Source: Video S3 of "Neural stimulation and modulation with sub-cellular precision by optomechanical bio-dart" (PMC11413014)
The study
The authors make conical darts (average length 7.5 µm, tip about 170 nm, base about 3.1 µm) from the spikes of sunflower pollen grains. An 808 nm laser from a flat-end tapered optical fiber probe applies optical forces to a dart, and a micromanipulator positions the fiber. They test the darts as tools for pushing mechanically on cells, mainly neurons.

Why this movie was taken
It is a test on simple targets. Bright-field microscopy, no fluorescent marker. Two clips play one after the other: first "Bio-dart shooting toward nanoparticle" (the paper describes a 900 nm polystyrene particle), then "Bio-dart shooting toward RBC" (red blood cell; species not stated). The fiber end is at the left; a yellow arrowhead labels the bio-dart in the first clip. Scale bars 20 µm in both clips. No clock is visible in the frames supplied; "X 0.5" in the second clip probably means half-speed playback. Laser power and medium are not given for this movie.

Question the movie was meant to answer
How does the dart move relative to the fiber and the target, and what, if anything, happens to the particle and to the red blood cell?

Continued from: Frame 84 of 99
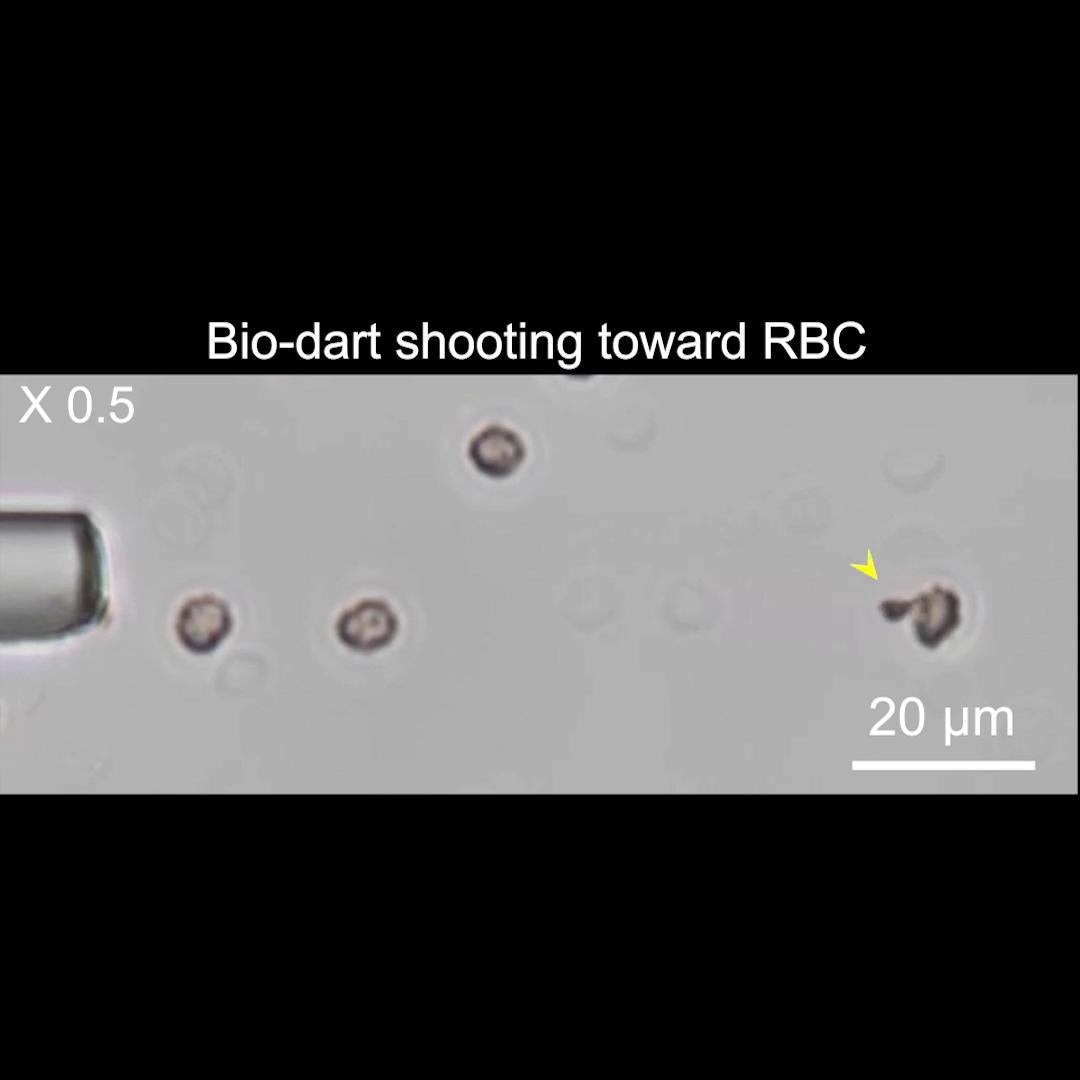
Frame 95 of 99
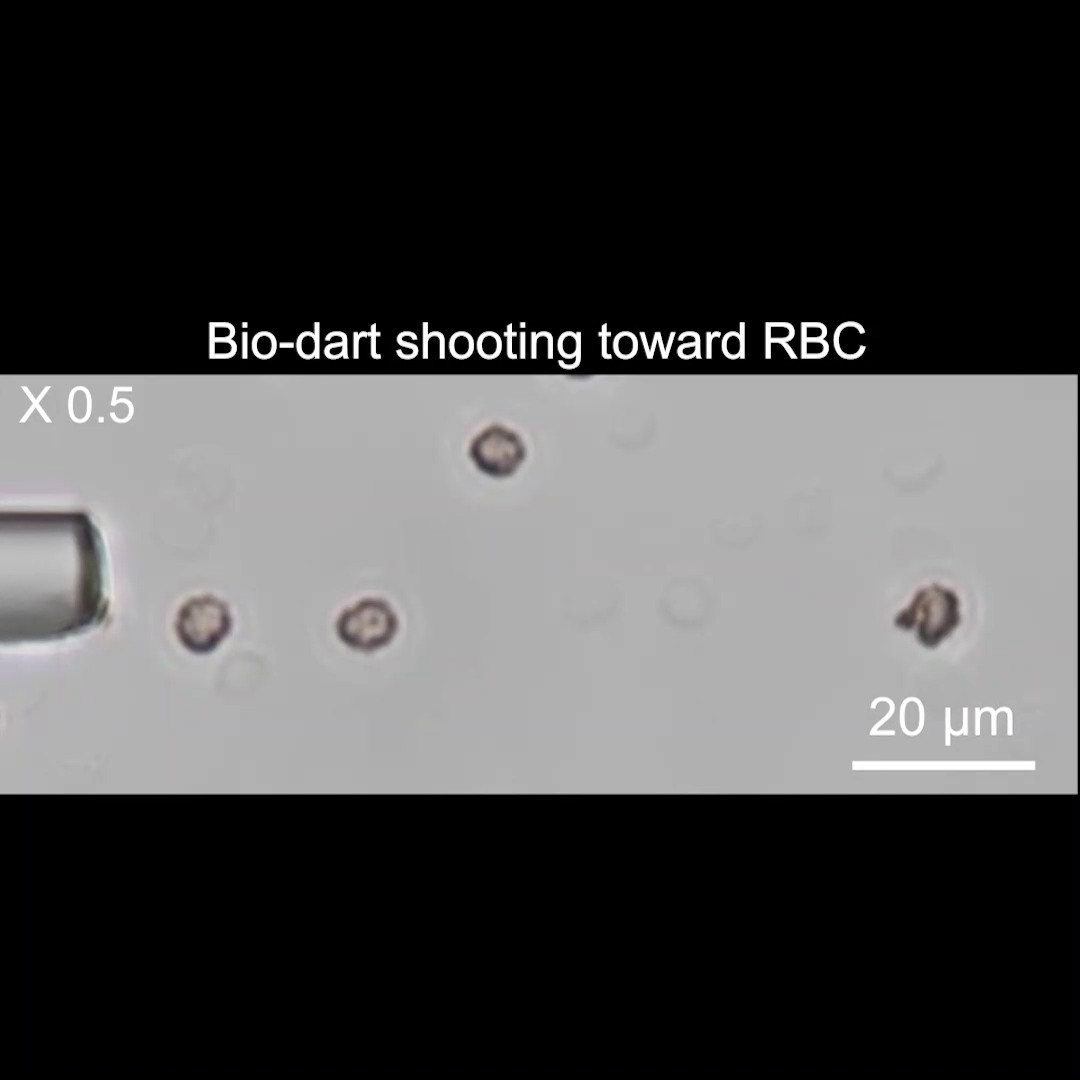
The exine dart has not fully stopped: it pivots against the red cell and creeps farther in, so the halt I described was only partial. Its base swings about 1.2 µm sideways and advances about 1.5 µm, mostly in the first half of the interval, then nearly stalls with the cone now angled across the rim. So small a swing would barely bring the base closer if the tip were fixed, so the dart is probably sliding deeper into, over or under the cell, or tipping out of the focal plane. Continued light pressure on an off-centre contact would produce this torque and slow creep, though Brownian motion or adhesion may contribute.

The cell's far edge does not move, which supports anchoring to the glass. Its rim stays interrupted beside the cone, consistent with a sustained dent, although overlap could mimic one. The cell does not pale, so there is no sign of the haemoglobin loss expected from lysis; a small, sealed puncture remains possible.

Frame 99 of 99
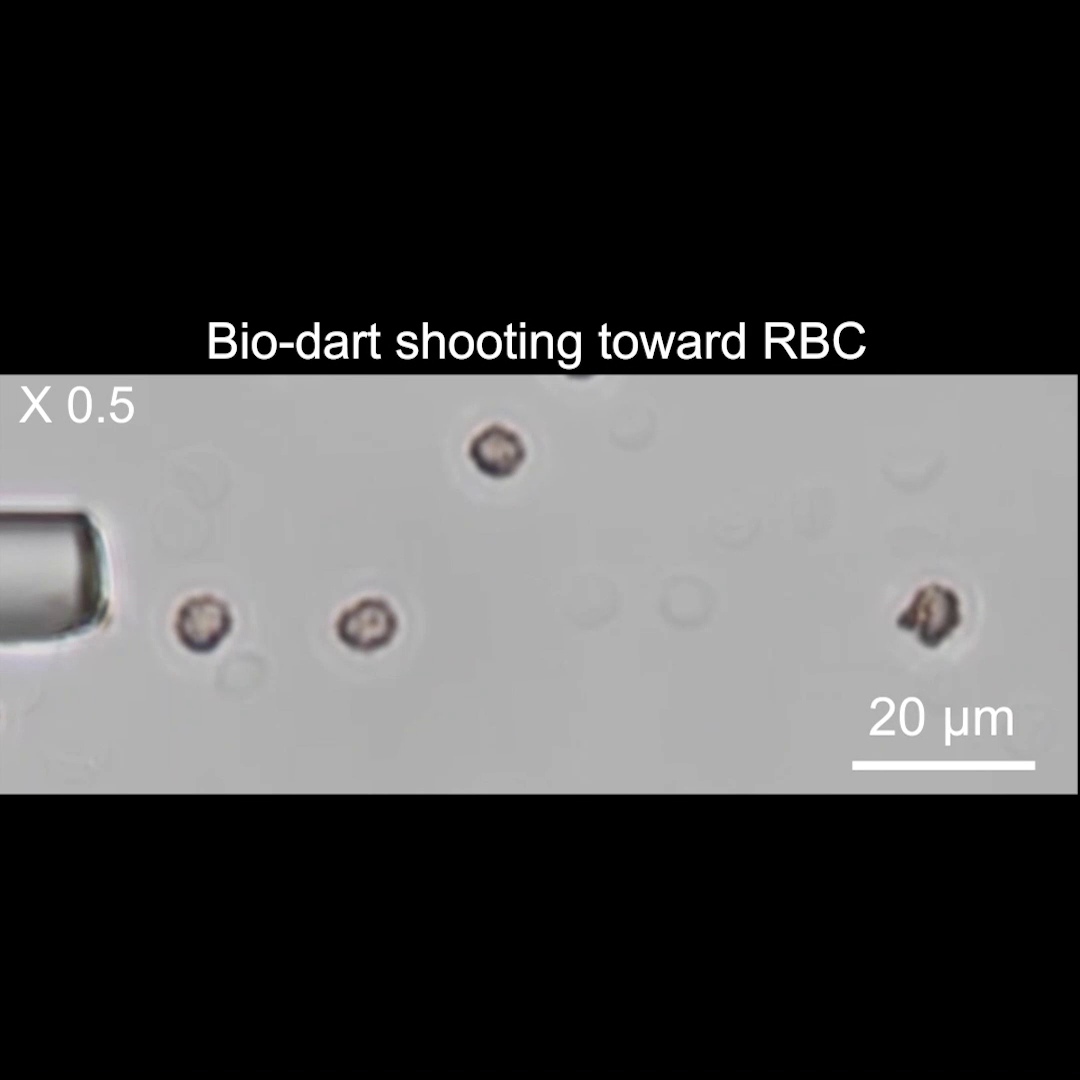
The dart and red cell have almost come to rest against each other. The base of the exine cone creeps in by no more than about 0.3 µm, near the limit of what can be resolved, and the cone stays angled across the interrupted rim. The cell's far edge does not move and its interior does not pale, so there is still no sign that it slides or loses haemoglobin.

At this scale, near-rest means any remaining light push is balanced by resistance from the cell, by adhesion or by the glass. The laser may also be off, with the tip simply stuck. Healthy red cells usually spring back within a fraction of a second once unloaded, though a crenated cell may recover differently. The clip shows neither withdrawal nor recovery, so it cannot separate a held elastic dent from lasting deformation, a small sealed puncture or simple overlap.

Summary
The bio-dart is a non-living cone of pollen wall, probably stiff. Light from the fiber appears to push it from its broad base while water drag limits its speed. No clock is visible, so times are frame numbers; frame spacing is uneven in the first clip, and the second shows each recorded image about twice.

In the first clip (frames 17–45), the dart starts about 5 µm from the fiber and travels tip-first to nearly 116 µm. It peaks near 8 µm per frame, slows to about 3, gains slightly as it slides onto the axis near frames 28–30, then slows again to under 2 µm per frame. Isolated longer steps are probably missing frames. From about frame 31 to 37 it carries the particle about 15 µm before the particle slips aside.

In the second clip (frames 46–99), the dart turns and drifts for about 25 frames, its forward motion dying away while it slides steadily toward the cell's line, perhaps with the laser weak or off. It begins a sustained advance at frame 72 and meets the red cell off-centre around frames 80–82. The cell shifts only about 0.3 µm and its rim becomes interrupted. The dart then pivots, creeps inward and nearly stops by frame 99.

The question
The movie answers this partly. Movement relative to the fiber is clear: both darts move tip-first away from a nearly stationary fiber (frames 17–45 and 72–82). The particle result is also fairly clear: it rides with the dart, then separates without visible sticking (frames 31–45), although it was already creeping before contact, probably under light pressure.

The red cell largely stops the dart, moves little and is probably dented (frames 82–99). Bright field cannot distinguish denting from piercing or overlap in depth. The clip shows no withdrawal or recovery, and without laser timing or power, the assignment of motion to light remains an inference.

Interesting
1. The dense red cells look crenated, and the target is angular before contact (frames 46–62). Water loss, ATP depletion or glass contact could cause this and stiffen them. I am fairly confident of the abnormal shape, not its cause. Compare fresh discs and crenated cells at controlled osmolality and ATP, using equal laser power.

2. The target barely slides while the dart pivots and creeps (frames 84–99). Adhesion could anchor the cell while its membrane and spectrin skeleton yield slowly; the dart could instead slide over it. Anchoring is likely, slow yielding uncertain. Vary surface coating, image in three dimensions, then switch off the laser and time recovery.

3. Faint rings lie among the dense cells, and the struck cell does not pale. The rings may be haemoglobin-depleted ghosts, suggesting earlier lysis, while the target probably avoids gross lysis during the clip. Ghost identity is a low-confidence guess. Measure haemoglobin absorption, refocus on the rings, and use membrane dye with an impermeant tracer to detect small punctures.

